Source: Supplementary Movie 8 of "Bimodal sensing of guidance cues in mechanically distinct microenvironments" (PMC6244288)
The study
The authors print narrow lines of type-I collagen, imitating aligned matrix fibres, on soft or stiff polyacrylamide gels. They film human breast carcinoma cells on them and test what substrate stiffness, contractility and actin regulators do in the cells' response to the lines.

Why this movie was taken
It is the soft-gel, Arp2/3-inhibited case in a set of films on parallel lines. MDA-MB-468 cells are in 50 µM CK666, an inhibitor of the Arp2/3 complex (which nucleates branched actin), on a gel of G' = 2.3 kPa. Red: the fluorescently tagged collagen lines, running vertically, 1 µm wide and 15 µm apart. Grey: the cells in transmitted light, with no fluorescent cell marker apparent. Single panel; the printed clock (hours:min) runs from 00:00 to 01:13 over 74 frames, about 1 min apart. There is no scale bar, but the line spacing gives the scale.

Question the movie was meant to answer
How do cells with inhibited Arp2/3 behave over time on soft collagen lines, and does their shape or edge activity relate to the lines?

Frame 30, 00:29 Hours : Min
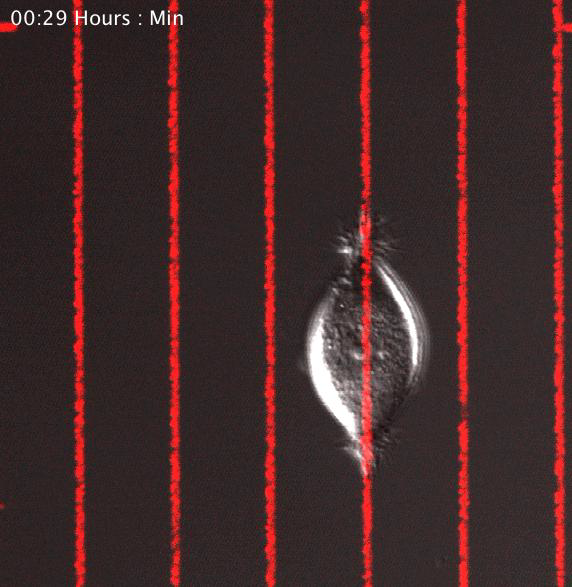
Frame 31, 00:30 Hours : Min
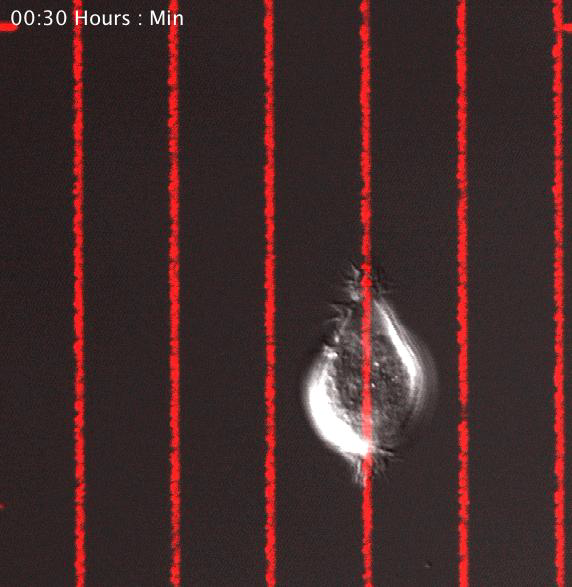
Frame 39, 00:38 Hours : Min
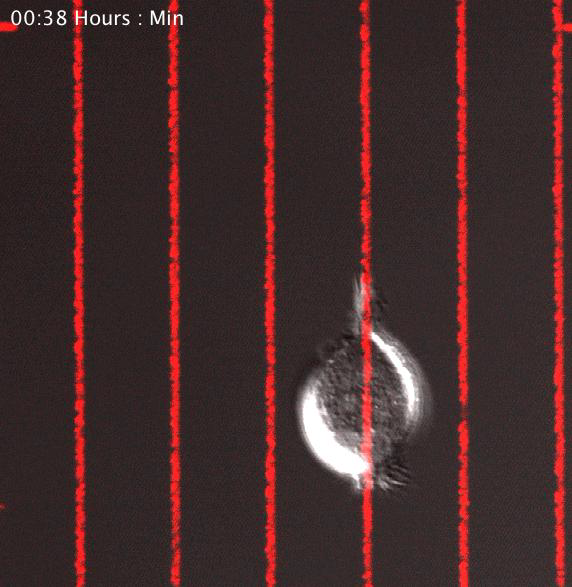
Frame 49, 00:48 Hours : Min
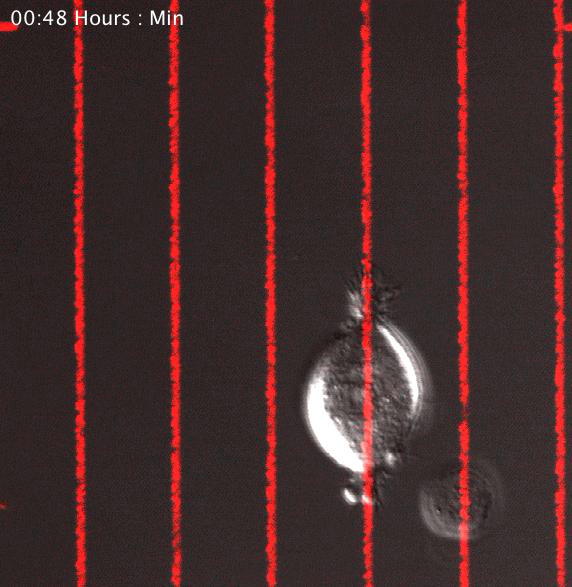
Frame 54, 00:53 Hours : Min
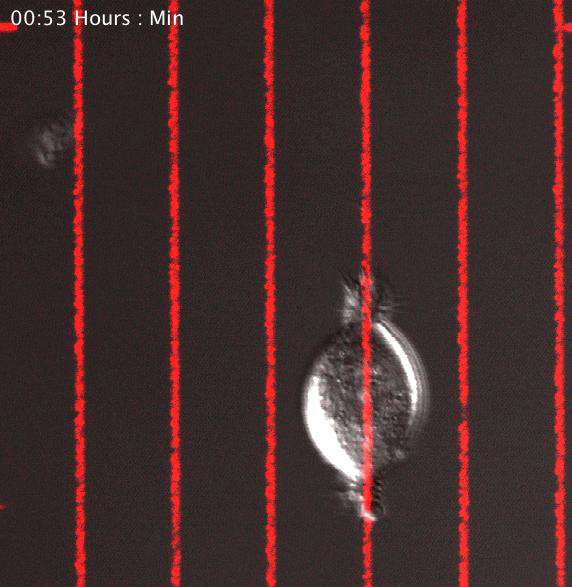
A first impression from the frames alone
All three failures start at nearly the same cell length, suggesting a length or stretch limit. Seen and measured in the notes: the cell spans about 41 µm before the 00:30 recoil, about 38 µm before the 00:35–00:37 slip and about 39 µm before the 00:54 recoil. It never clearly passes 41 µm, and it does not fail in the last 15 min at about 32–33 µm. The intervals between failures differ greatly (about 6 and 18 min), so length predicts failure better than elapsed time. Inference: tension rises with stretch until it exceeds what the weaker soft-gel adhesion can bear, giving a load-and-fail cycle of the whole cell. The cell also stays near 40 µm for some minutes before failing (00:25–00:29), so time under load may matter too. Three events in one cell cannot establish a threshold.

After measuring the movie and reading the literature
Cell's rear grip failed twice while long
One Arp2/3-inhibited breast cancer cell on a soft collagen line lost its rear grip within a minute twice, both times when it was about 40 to 42 µm long, but it had first stayed that long for many minutes without failing, so two events in one cell hint that long cells fail more easily and do not show a fixed length limit.

The test this claim needs, failure rate against length in many soft-gel, Arp2/3-inhibited cells with traction measured, cannot be run: the paper provides one such cell on film. What follows is two events in one cell.

The cell moves down a collagen line. The first reader proposed three losses of grip at nearly the same length. Tracking both tips against the 15 µm line spacing confirms two. The trailing tip jumps 7.3 µm at 00:30 and 13.1 µm at 00:54; no other one-minute retreat of that tip exceeds 1.7 µm. Lengths just before were 41.9 and 40.0 µm. The leading tip did not retreat. The claimed event at 00:35-00:37 shows no step: the upper tuft thins and creeps down about 4 µm over five minutes with length near 36-37 µm. It may be a slow slip.

Does length matter? Both recoils fell within the 15 minutes the cell spent at 40 µm or more, none in 58 shorter minutes (P = 0.04; 0.08 with a 39 µm cut). The second came at the longest frame of its cycle. These results favour some length effect, though the cut-offs were chosen afterwards. A fixed limit fits less well. The cell waited 17 minutes after first reaching 39 µm before the first recoil, but only 4 before the second, and it was not lengthening over the last 11 minutes before the first. The similarity of the three claimed lengths says nothing: three random frames match as closely with P = 0.37 to 0.60.

No other movie repeats the condition. A stiff-gel cell in the same inhibitor held 63-74 µm for two hours. A control cell on the soft gel lost one end from about 80 µm, over several minutes and at the end its body was moving towards. These exclude a limit common to the cell type, not one specific to this condition.

The source paper names these 'protrusion failures (catastrophes)'. Its population plots show that this cell is unusually long for its group, and its kymographs omit this condition. Stick-slip rear release on lines is already reviewed, with front-rear coupling described as weak.

My reading is ordinary stick-slip rear detachment, perhaps likelier when the cell is long, with variable delay. The jumps and lengths are seen; tension, adhesion strength and the randomness of timing are untested.

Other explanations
1. Length limit near 40-42 µm for this cell (about 15%). For: 2 of 2 recoils at 40 µm or more; recoil 2 at its cycle maximum; no recoil at 28-35.5 µm afterwards. Against: 12 minutes at 41 µm or more gave 1 event, and 17 min passed between first reaching 39 µm and recoil 1. Movies 9 and 1 exceed it, but under other stiffness or drug, so they only exclude a limit of the cell type.
2. Time under load (about 15%). For: long plateau before recoil 1. Against: 4 min suffices before recoil 2. It overlaps the favoured reading and cannot be separated with 2 events.
3. Rear weakening or polarity signalling independent of length (about 8%). For: always the upper end. Against: length association above; the upper end re-extended after recoil 2.
4. Artefact (about 2%): lines fixed, clock continuous, no debris seen at the upper tip in frames 30-31 or 54-55.
The closeness of the three claimed lengths is no evidence either way: three random frames are as close with P = 0.37 (all frames) or 0.60 (frames 13-54).

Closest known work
PMC11062138 (opened, passages), nearest: review of cell migration on 1D lanes. Same: back edge oscillating while the front moves steadily, clutch stick-slip, elastic front-rear coupling, clutch release at a critical force. It cites Hennig 2020, Ron 2020, Sens 2020 and Amiri 2023, which I did not open. Differs: the data highlighted are largely MDA-MB-231 on fibronectin lanes; no soft CK666 collagen lines in the passages read. It describes front-rear mechanical coupling as weak, which speaks against a simple stretch limit. What is left as new: lengths and waiting times for 2 rear failures in one soft CK666 cell.
PMC6244288 (source, opened): names the failures, no length rule found.
PMC5458120 (not opened, abstract beginning): motor-clutch migration simulator.
PMC7380942 (not opened, abstract beginning): RhoGTPase waves coordinate front and rear, a signalling alternative.

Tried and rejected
- Trackers in checks: background leak after frame 56, missed faint tips. Replaced by a check.
- Lower-tip retreat at frame 51 (-9.8 µm) and the frames 50-54 tip speed in a check are debris artefacts; not used.
- My first claim that 7 longer frames before recoil 1 argue against a limit: withdrawn, differences under 1 µm. Counts at 42 µm and above (0 of 7) are also withdrawn, since frame 30 reads 41.9 µm.
- Movie 1 tracking failed in a check and was repeated; 86-88 µm readings there partly bridge to a neighbouring cell.
- Movie 2 tracking is noisy; collapse not counted.
- Title or topic searches for Hennig, Sens, Ron and Amiri did not return those papers.

